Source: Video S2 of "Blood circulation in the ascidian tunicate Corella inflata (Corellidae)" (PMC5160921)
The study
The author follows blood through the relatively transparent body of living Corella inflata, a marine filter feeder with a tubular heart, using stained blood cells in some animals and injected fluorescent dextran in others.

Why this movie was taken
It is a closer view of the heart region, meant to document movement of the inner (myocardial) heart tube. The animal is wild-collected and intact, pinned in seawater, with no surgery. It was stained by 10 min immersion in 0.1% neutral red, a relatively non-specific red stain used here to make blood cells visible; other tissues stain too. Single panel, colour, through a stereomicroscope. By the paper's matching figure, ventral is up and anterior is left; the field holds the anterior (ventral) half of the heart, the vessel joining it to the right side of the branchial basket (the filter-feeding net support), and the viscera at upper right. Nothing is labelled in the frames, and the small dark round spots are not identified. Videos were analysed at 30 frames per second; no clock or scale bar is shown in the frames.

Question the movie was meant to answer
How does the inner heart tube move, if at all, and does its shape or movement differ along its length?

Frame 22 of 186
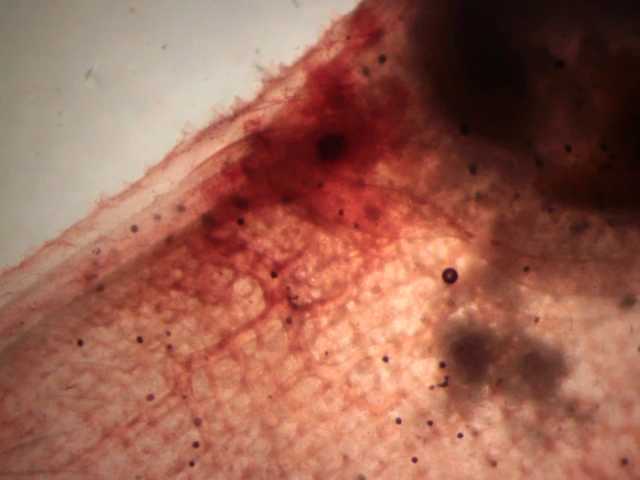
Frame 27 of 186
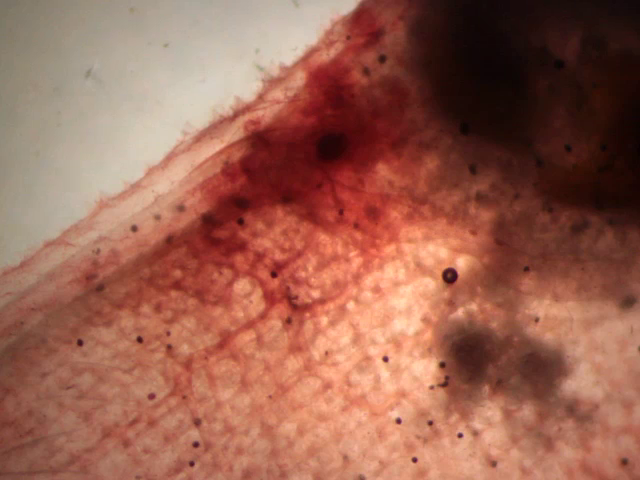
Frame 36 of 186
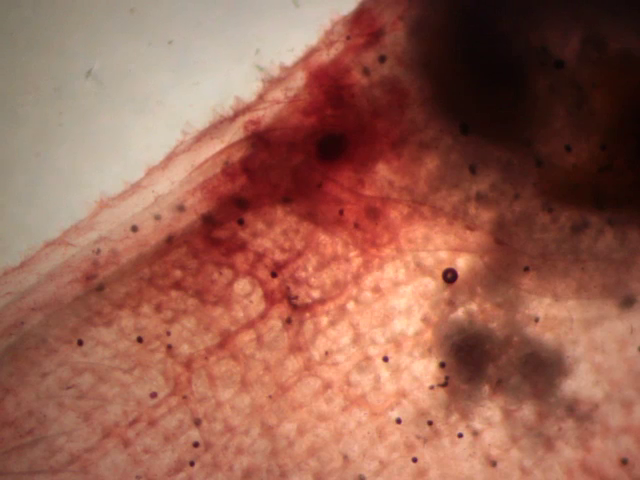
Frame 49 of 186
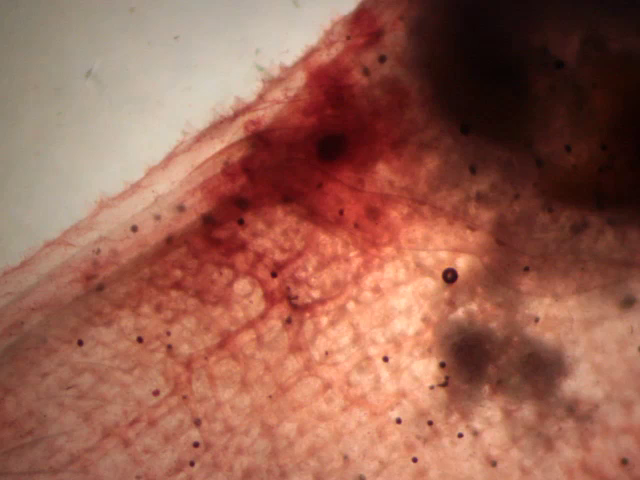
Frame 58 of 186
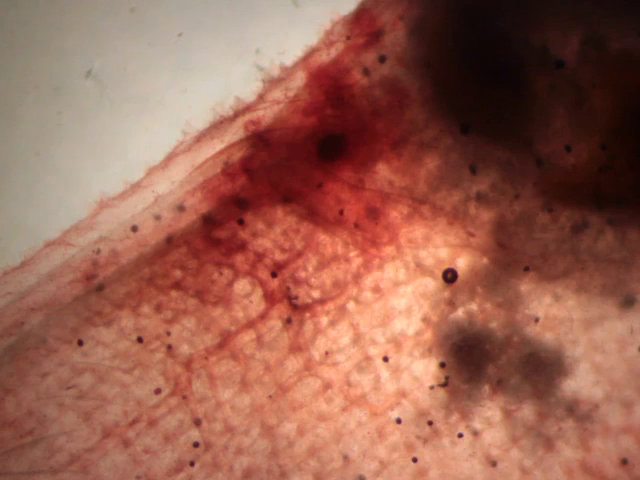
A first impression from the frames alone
The peristaltic wave lingers at the waist while the segment ahead distends, then moves on quickly. In all four beats the indentation crosses the posterior stretch steadily. The waist walls then stay close together for about 0.4 s (about frames 13-25, 58-70, 102-114, 149-161) while the ventral line ahead bows outward. Within about 0.1-0.15 s the waist reopens and a crease appears far anteriorly. A plain peristaltic tube would be expected to carry a steadier wave. Possible explanations, all inference, are local slowing of conduction, a longer-lasting contraction at the waist, a change in fibre angle or raphe position, or the waist acting as a temporary valve that loads a compliant segment before it is expelled. No pressure or flow is measured here.

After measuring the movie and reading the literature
Heart tube's waist stays pinched longer each beat
In one sea squirt's tube-shaped heart, filmed for four beats, the narrow waist looks pinched for longer than the tube behind it every time, mainly because the squeeze reaches the waist early and only slightly because it leaves late.

What cannot be settled comes first: this is one animal, one view and four beats. There is no calcium, pressure or usable flow signal, and the one other movie does not show a late release.

The lingering itself is real as wall motion. At the waist of the heart tube the walls stay less than half their relaxed distance apart for 13, 15, 13 and 15 frames in the four beats, about 0.43-0.50 s. Wall displacement lasts about 0.26 s behind the waist and 0.42 s at it. The waist is longer in 48 of 48 tests at middle and high thresholds, and in 69 of 72 overall. Video keyframes recur every 24 frames, out of step with the beat.

Why is it longer? Mostly because the squeeze gets there early. The leading edge reaches the waist ahead of the line set by the posterior stretch in 72 of 72 tests, running at 16-23 px per frame against 9-10 behind. That speaks against slow conduction. The release is late in 47 of 48 tests at middle and high thresholds but in only 9 of 24 at the low one, so "late release" is weaker than I first thought. Lateness also appears behind the waist, at s=280, and near the anterior end. In the four-beat average a second crease forms far ahead while the waist crease is still fading.

The idea that the hold loads the segment ahead is weak. About 60% of the bowing comes before the hold, although it is slightly faster during it, and part is the tube shifting sideways.

Video S1 shows blood rather than walls and is blank at the node. Just past it the front is again early, by 4.4 frames, but the tail is 2.5 frames early and the clear band is no longer than behind. The early front repeats; the long hold does not.

The source paper already describes a stationary pinch, blood forced through, and a mirror-image fold appearing beyond. It says the pinch is not a valve and blames it for a dip in blood velocity. I found no dwell or edge timing in it. A valve-like Ciona kink was suggested by Brocas and colleagues, as cited in PMC5753120.

My reading, inferred: a twisting squeeze changes hand at a fixed narrow place, so its fold parks and re-forms ahead. The main rival is rotation through the line of sight. What is added is a modest timing measurement. A second view with calcium imaging would decide.

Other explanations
(a) VIEW OR ROTATION (about 30%): an oblique twist turning through the line of sight looks parked and then jumps. For: one-sided indentation and ventral shift of the tube, no late tail in S1. Against: both waist walls visibly approach and part. Not testable from one view.
(b) PROLONGED ACTIVE CONTRACTION of waist muscle (about 10%): fits the longer duration; no calcium, voltage or force recorded. The longer band is absent beyond the node in S1.
(c) SLOW CONDUCTION (under 5%): predicts a late front; the front is early in 72 of 72 tests.
(d) VALVE LOADING A COMPLIANT SEGMENT (about 4%): about 60% of bowing precedes the hold and part is sideways shift. For it: bowing is slightly faster during the hold. The author says the pinch is not a valve. Flow untested.
(e) VIDEO ARTEFACT (about 1%): keyframe and beat periods differ.

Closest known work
Nearest: PMC5160921 (source, opened). Same heart, pinch, fold reappearing beyond it, flow dip blamed on the pinch. Left as new: only the timing, i.e. a 0.43-0.50 s dwell in four beats with an early front. It cites Hecht 1918 (node in Ascidia atra, a real landmark) and Goodbody 1974 (apparent constriction as a shift of the raphe); neither original was read. PMC5753120 (opened): kinked valveless pump model; cites Brocas et al. 1966 as speculating that the kink of the Ciona heart might act as a valve; no wall timing in the passages read. PMC5023151 (opened): Ciona review; myofilaments at 60-70 degrees to the raphe, a slight spiral; no dwell in the passages read. PMC10965623 (opened): Ciona heart ligation; passages read not about wave timing.

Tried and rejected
My first draft said the release is what comes late. A check narrows this: the front is early in 72 of 72, the tail late in 56 of 72 and in only 9 of 24 at the lowest threshold. With a relaxed-phase baseline the 30% tail estimates go strongly negative because low-level posterior displacement outlasts the pulse, as also seen in the s=320 wall trace.
Slow conduction: rejected on front timing.
Blood flow in S2: vessel flicker gave no clear beat-locked signal above control and no positive case exists in this movie, so uninformative. The moving dark spot shows no evident beat pattern.
Upper-wall tracking failed at s=75, 90, 125 for part of the cycle; lower-wall edge tracking at s=110-180 was unreliable, so no net lumen width is claimed. Mean green across the tube was too contaminated for a tail fit.

